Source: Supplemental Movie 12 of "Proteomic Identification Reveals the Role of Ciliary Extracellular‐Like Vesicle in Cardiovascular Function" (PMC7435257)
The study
The authors study bulb-like vesicles on primary cilia (ciliary extracellular-like vesicles), list candidate proteins by proteomics, and test some of them by knockdown in cells, zebrafish and mice.

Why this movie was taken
To measure heart rate and cardiac contractility in zebrafish. Seven rows, top to bottom: control (scrambled injection in the paper), F11R mRNA, F11R morpholino (MO, knockdown), F11R MO + mRNA, PGRMC2 mRNA, PGRMC2 MO, PGRMC2 MO + mRNA. The MO + mRNA rows are rescue tests using the human gene. Right: greyscale transmitted-light view of each fish; individual structures are not labelled. Left: a red trace of image intensity against time, with an axis of 0 to 21 s; the recording is about 20 s. The trace is image brightness, not a fluorescent reporter, and the intensity axis has different values in each row. The age of the fish and a scale bar are not given.

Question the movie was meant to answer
Do the rate and strength of the heartbeat differ between control, mRNA-injected, knockdown and rescue fish, and if so how?

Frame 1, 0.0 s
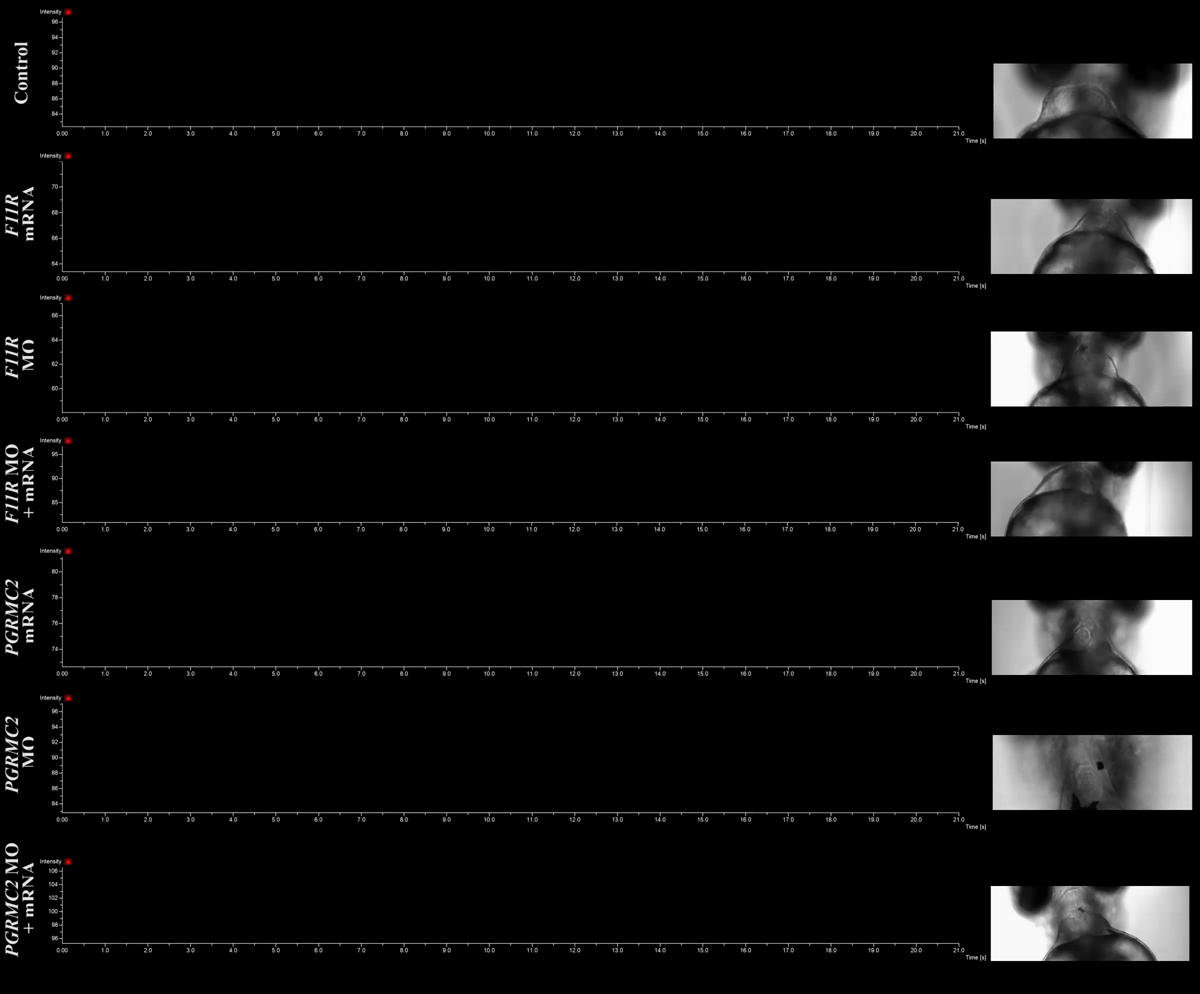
Each row shows the living heart of a young zebrafish, probably an embryo or early larva, lying in the transparent region between the dark eyes and the rounded yolk. At this stage the heart is a looped tube with an atrium and a ventricle. From other work, pacemaker cells at the venous inflow start each beat; excitation spreads through the atrial muscle, slows at the atrioventricular canal, then triggers the ventricle. As the walls move and light-absorbing blood fills and leaves the chambers, local brightness should rise and fall with each cycle. Trace frequency can therefore report rate, but its height is only an indirect guide to contraction strength, especially with different axes.

The experiment changes F11R, a junctional adhesion protein, and PGRMC2, a heme-binding membrane protein, both cilia-vesicle candidates here. Knockdown could affect the heart through cilia-dependent development, through muscle or endocardium directly, or through general morpholino toxicity; rescue by human mRNA would argue for specificity.

No rhythm can be judged yet, since all seven traces are empty and one still cannot show whether a heart is beating. The thin-walled heart region is visible with varying clarity, and the PGRMC2 knockdown fish is framed differently, without clear eye and yolk outlines, so its anatomy cannot be compared directly.

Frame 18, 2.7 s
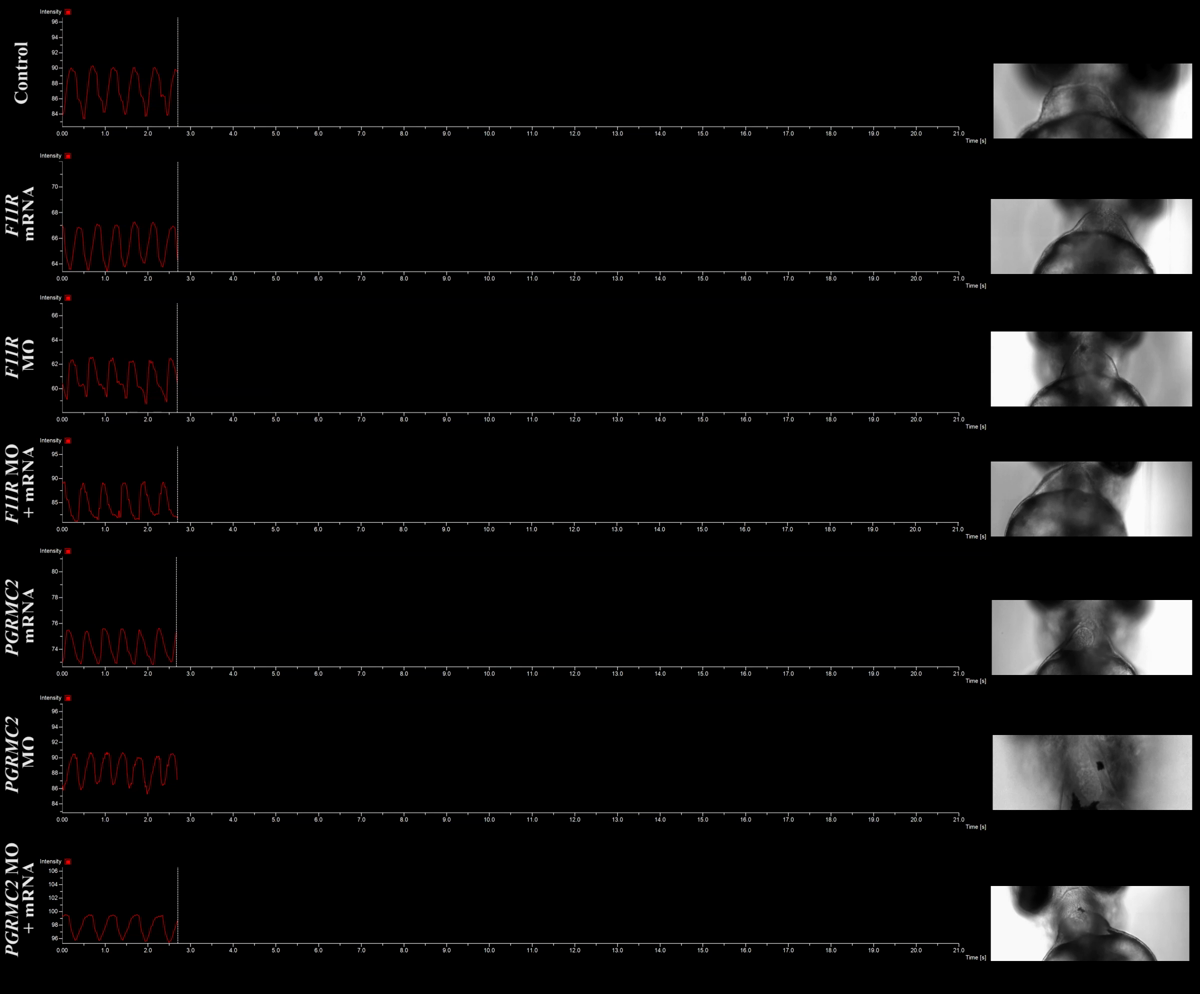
All seven hearts are beating in regular cycles, so neither knockdown has abolished pacemaking or the muscle's ability to follow it. In most of the fish views two neighbouring parts of the heart brighten and darken in turn, clearest in the control, as expected of an atrium and a ventricle taking turns to fill. Each trace oscillation therefore probably marks one full cycle. Counting them gives about 122-130 beats per minute in control, F11R knockdown and F11R rescue fish, and 137-141 with either mRNA alone. The PGRMC2 knockdown heart is fastest, near 155, and its rescue slowest, near 108. Most fish views run slower than their traces, so only the traces give rates. These are single fish over four to seven beats, and rate also depends on age and temperature, so no gene effect follows yet.

The F11R knockdown trace rises steeply, then falls through a shoulder, and the control falls through a smaller step of the same kind. Overlap of atrial and ventricular movement in the measured area could give both; slower relaxation is possible. The swing is about 6 units in control, 3-4 in F11R knockdown and 7-8 in its rescue. This fits weaker motion restored by mRNA, but chamber position, focus and blood content could also change it.

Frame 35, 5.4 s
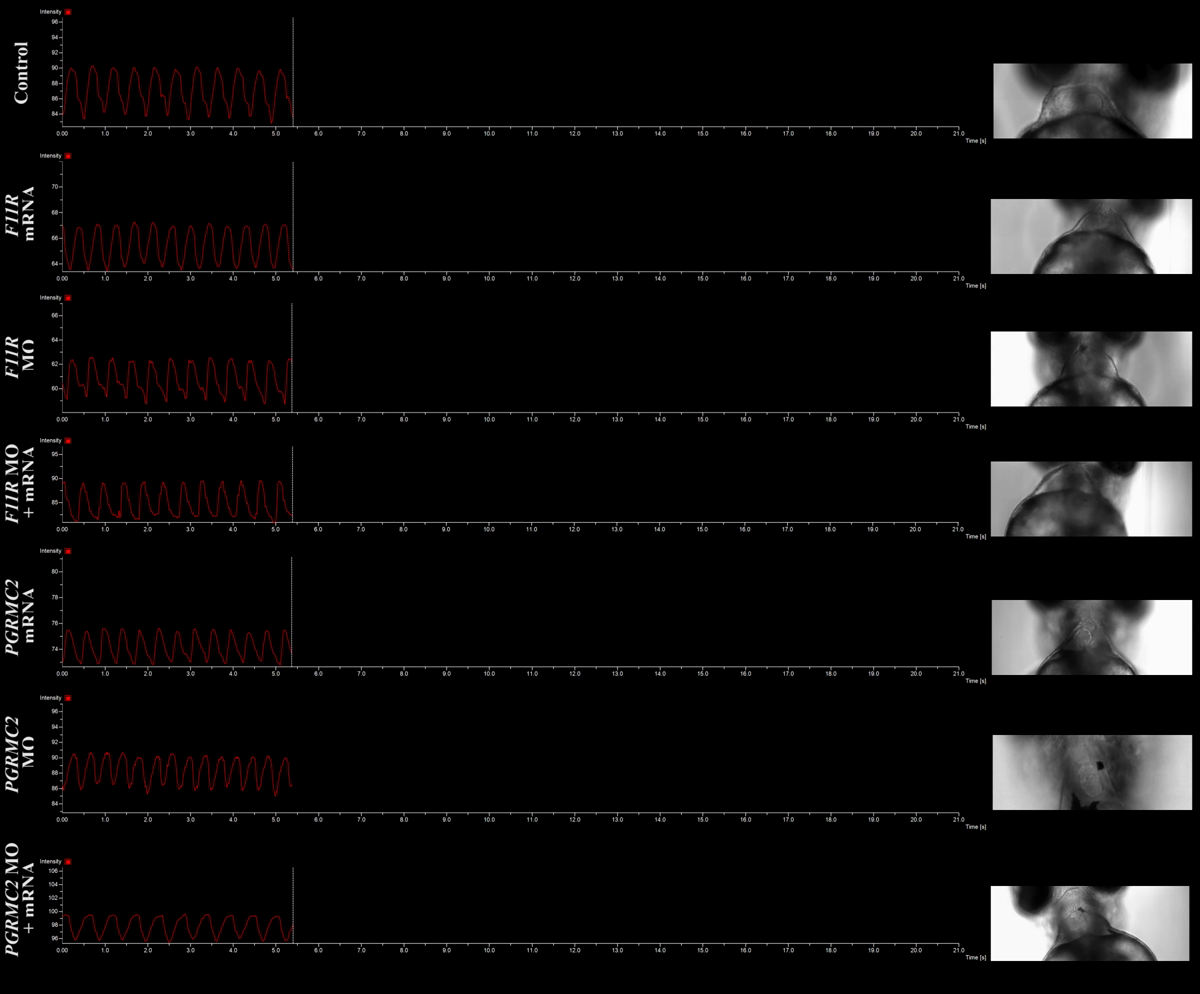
All seven hearts hold a regular rhythm through this interval. Every pacemaker impulse appears to be followed by a contraction, since no trace shows a pause or a dropped beat. Six hearts keep nearly the same pace: about 123 per minute in control, 130 in F11R knockdown, 137-142 with either mRNA, near 157 in PGRMC2 knockdown and 110 in its rescue. The F11R rescue heart has begun to quicken, from about 128 to 133 per minute. Warming under the lamp or recovery from handling could do this as well as any effect of the injected mRNA. The knockdown's faster beat could come from altered pacemaker cells or from stress, age or temperature.

The shoulder in the F11R knockdown recurs in nearly every cycle, and the control keeps its smaller step, so the shape is probably a feature of how each heart moves through its measured area. The rescued heart has brief peaks separated by long low phases, so its waveform does not simply return to control.

Contractility is less clear than the first beats suggested: F11R mRNA alone swings only about 3.4 units and PGRMC2 mRNA about 2.6, so a small swing is not peculiar to knockdown.

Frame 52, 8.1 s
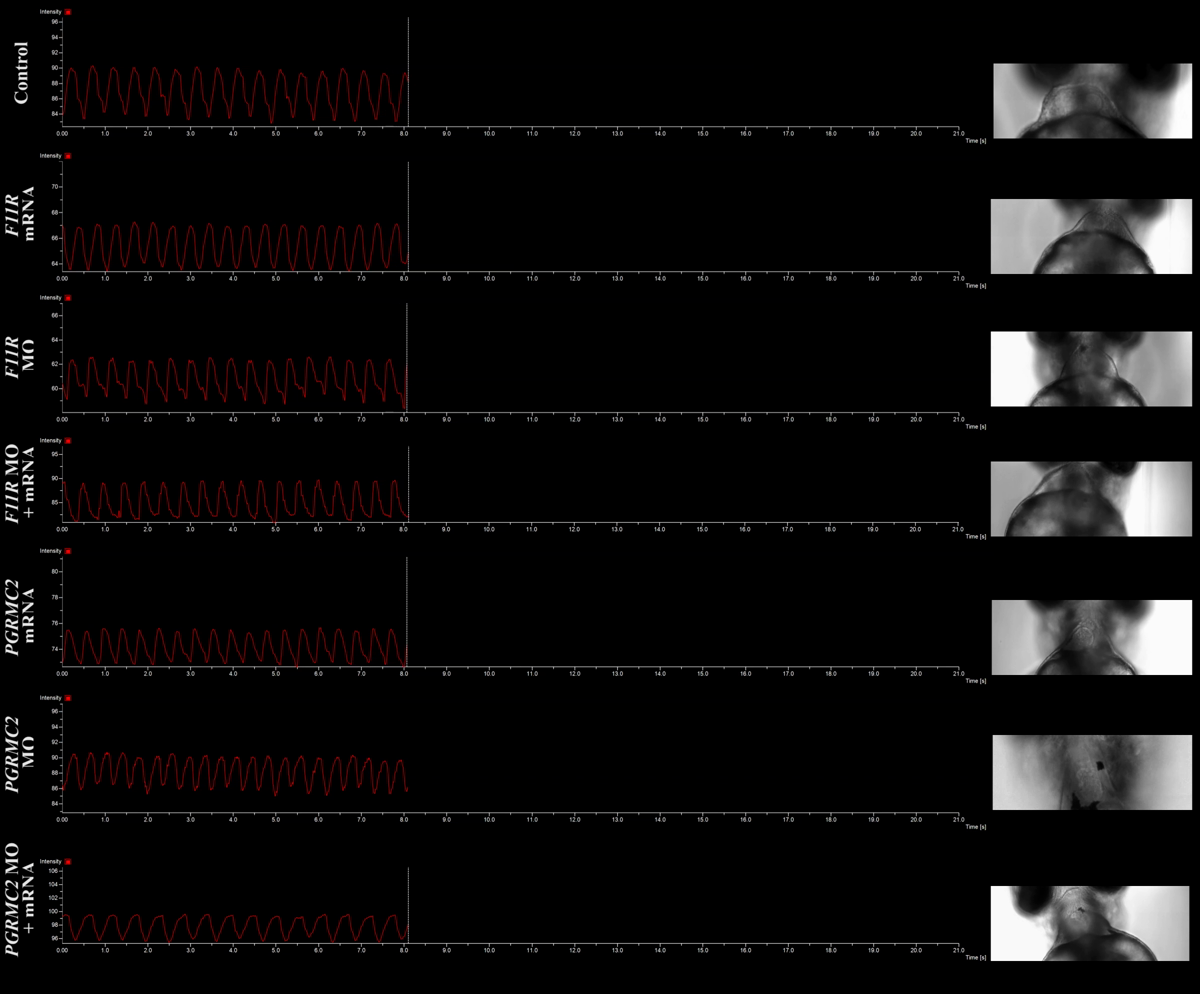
All seven hearts beat with no pause or skipped beat, so each pacemaker keeps a regular rhythm that the muscle follows. Counts over 8 s remain close to before in most fish: about 123 beats per minute in control, 157 in PGRMC2 knockdown and 110 in its rescue. The F11R rescue heart is the exception, now near 135 per minute after starting near 128. The large differences between fish are therefore steady during the recording rather than brief fluctuations, although one fish per group still cannot tie them to a gene.

The F11R knockdown keeps its shoulder while its level wanders: troughs stay shallower for two or three beats around 6 s, then deepen again toward 8 s. Beat timing barely changes, so the pacemaker is probably not the cause. Filling or wall motion may vary from beat to beat, or the fish may shift slightly in the measured area. In PGRMC2 knockdown peaks and troughs have both drifted down by about half a unit or a little more while the swing is kept, which does not mean weakening contraction.

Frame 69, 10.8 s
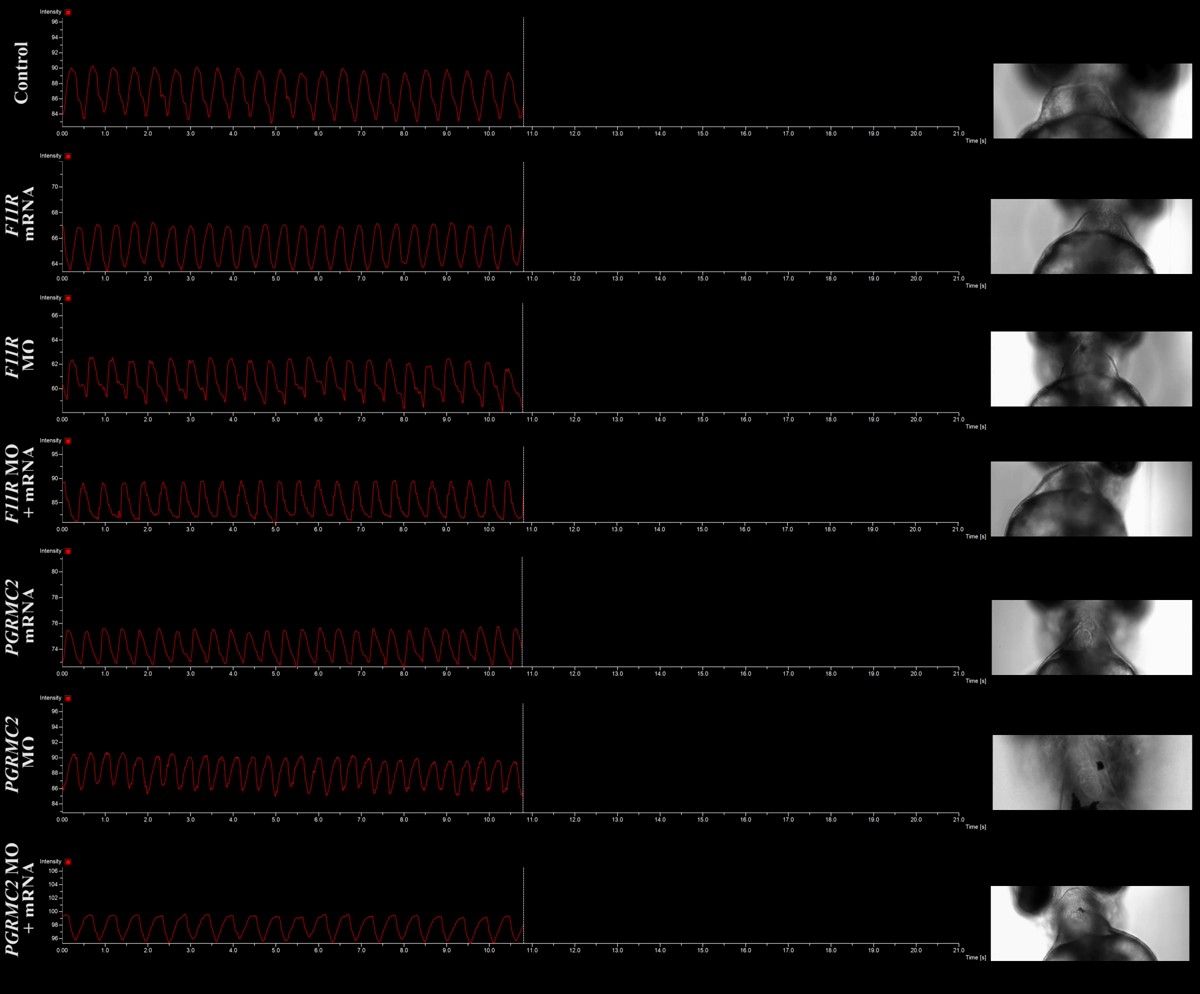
All seven hearts keep beating with no pause or dropped beat, so pacemaking and its coupling to contraction remain intact past 10 s. The PGRMC2 knockdown heart is still fastest and its rescue slowest. The F11R rescue holds the quicker pace it has reached, near 136 beats per minute, and so runs faster than both the control and the F11R knockdown.

The F11R knockdown heart again varies in level from beat to beat, but its timing stays regular. Around 8-8.6 s its peaks and troughs sink together, recover near 9-9.5 s, then sink again by 10.4 s. Because the swing stays near 3-4 units while the whole level moves, a change in contraction strength is less likely than a slow change in blood content or position within the measured area. This weakens the earlier suggestion of uneven filling or wall motion, without excluding it. The shoulder persists throughout.

In PGRMC2 knockdown, the slight decline of the peaks has levelled off, which also argues against progressive weakening.

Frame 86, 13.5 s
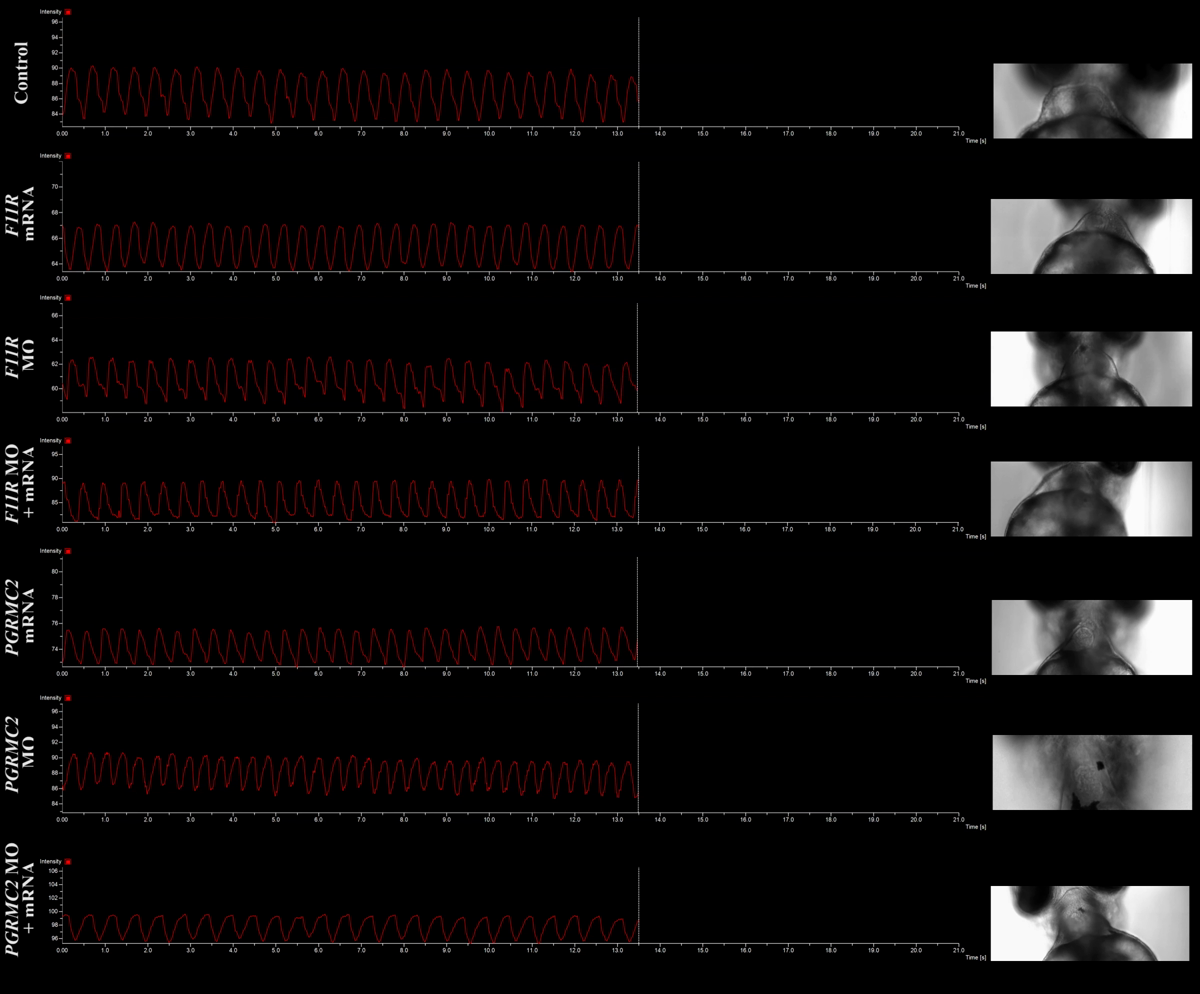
All seven hearts keep beating with no pause or dropped beat, so pacemaker firing and the muscle's response to it stay intact past 13 s in knockdown and rescue fish alike. The F11R rescue has edged up again, to about 137 beats per minute.

In the view of the PGRMC2 knockdown fish, a dark shape at the head-side edge, probably an eye, shifts abruptly at about 11.3 s, while the heart and the pigment cell beside it stay in place and the beating goes on. This fish can therefore still make small movements, which could disturb a brightness trace without any change in the heart.

The F11R knockdown heart recovers from its low level near 10.4 s. Its peaks return and its troughs stay shallower from about 11 to 12 s. Since the beats stay evenly spaced, this still looks like a slow shift in blood content or heart position rather than a rhythm fault.

The control heart's peaks have slipped from about 90 to 89 units, and its troughs from about 83.8 to 83.2, so its swing is nearly unchanged. Drift of this size, present without any knockdown, should not be read as weakening contraction.

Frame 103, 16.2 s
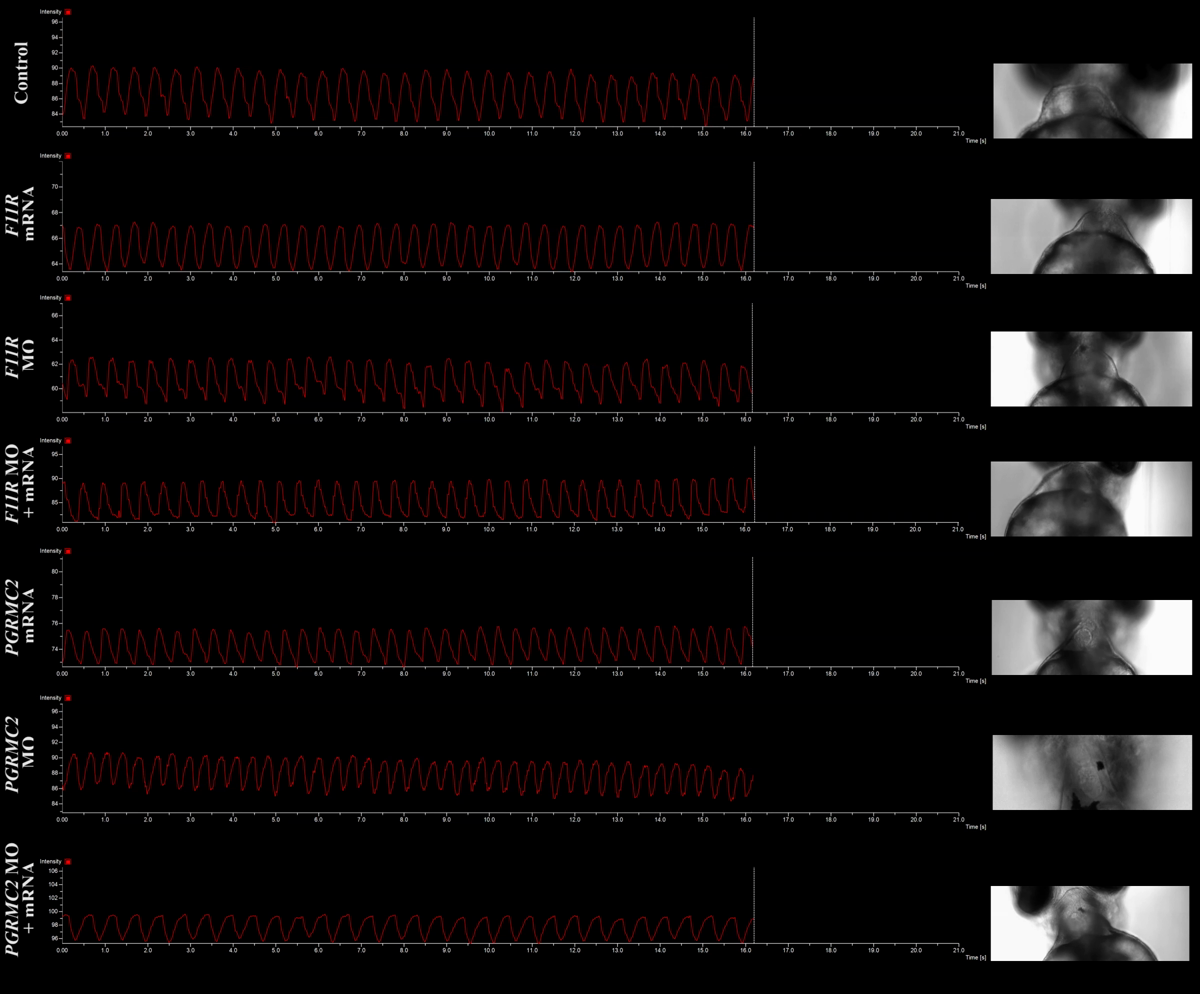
All seven hearts keep beating with no pause or dropped beat, so pacemaking and the muscle's response to it have lasted unbroken for 16 s, with the PGRMC2 knockdown still fastest and its rescue slowest. The F11R rescue heart now beats near 140 times per minute, a rise of about a tenth since the start; its pacemaker has quickened while the F11R knockdown has stayed near 130.

The PGRMC2 knockdown signal sinks further from about 14.5 s, so its earlier levelling off was temporary. Its peaks slip from about 89.5 to 88.5 units, and its troughs also drop, to just above 84. Because most of the swing is kept, a slow change in heart position, blood content or illumination is more likely than failing contraction.

In the F11R knockdown, peaks dip around 14.2 s, recover, then dip again near 16 s without losing their even spacing. In its rescue, troughs become shallower and peaks slightly higher from about 15 s, with no clear change in peak width. The whole level has moved up, which more likely reflects heart position or blood content than altered contraction.

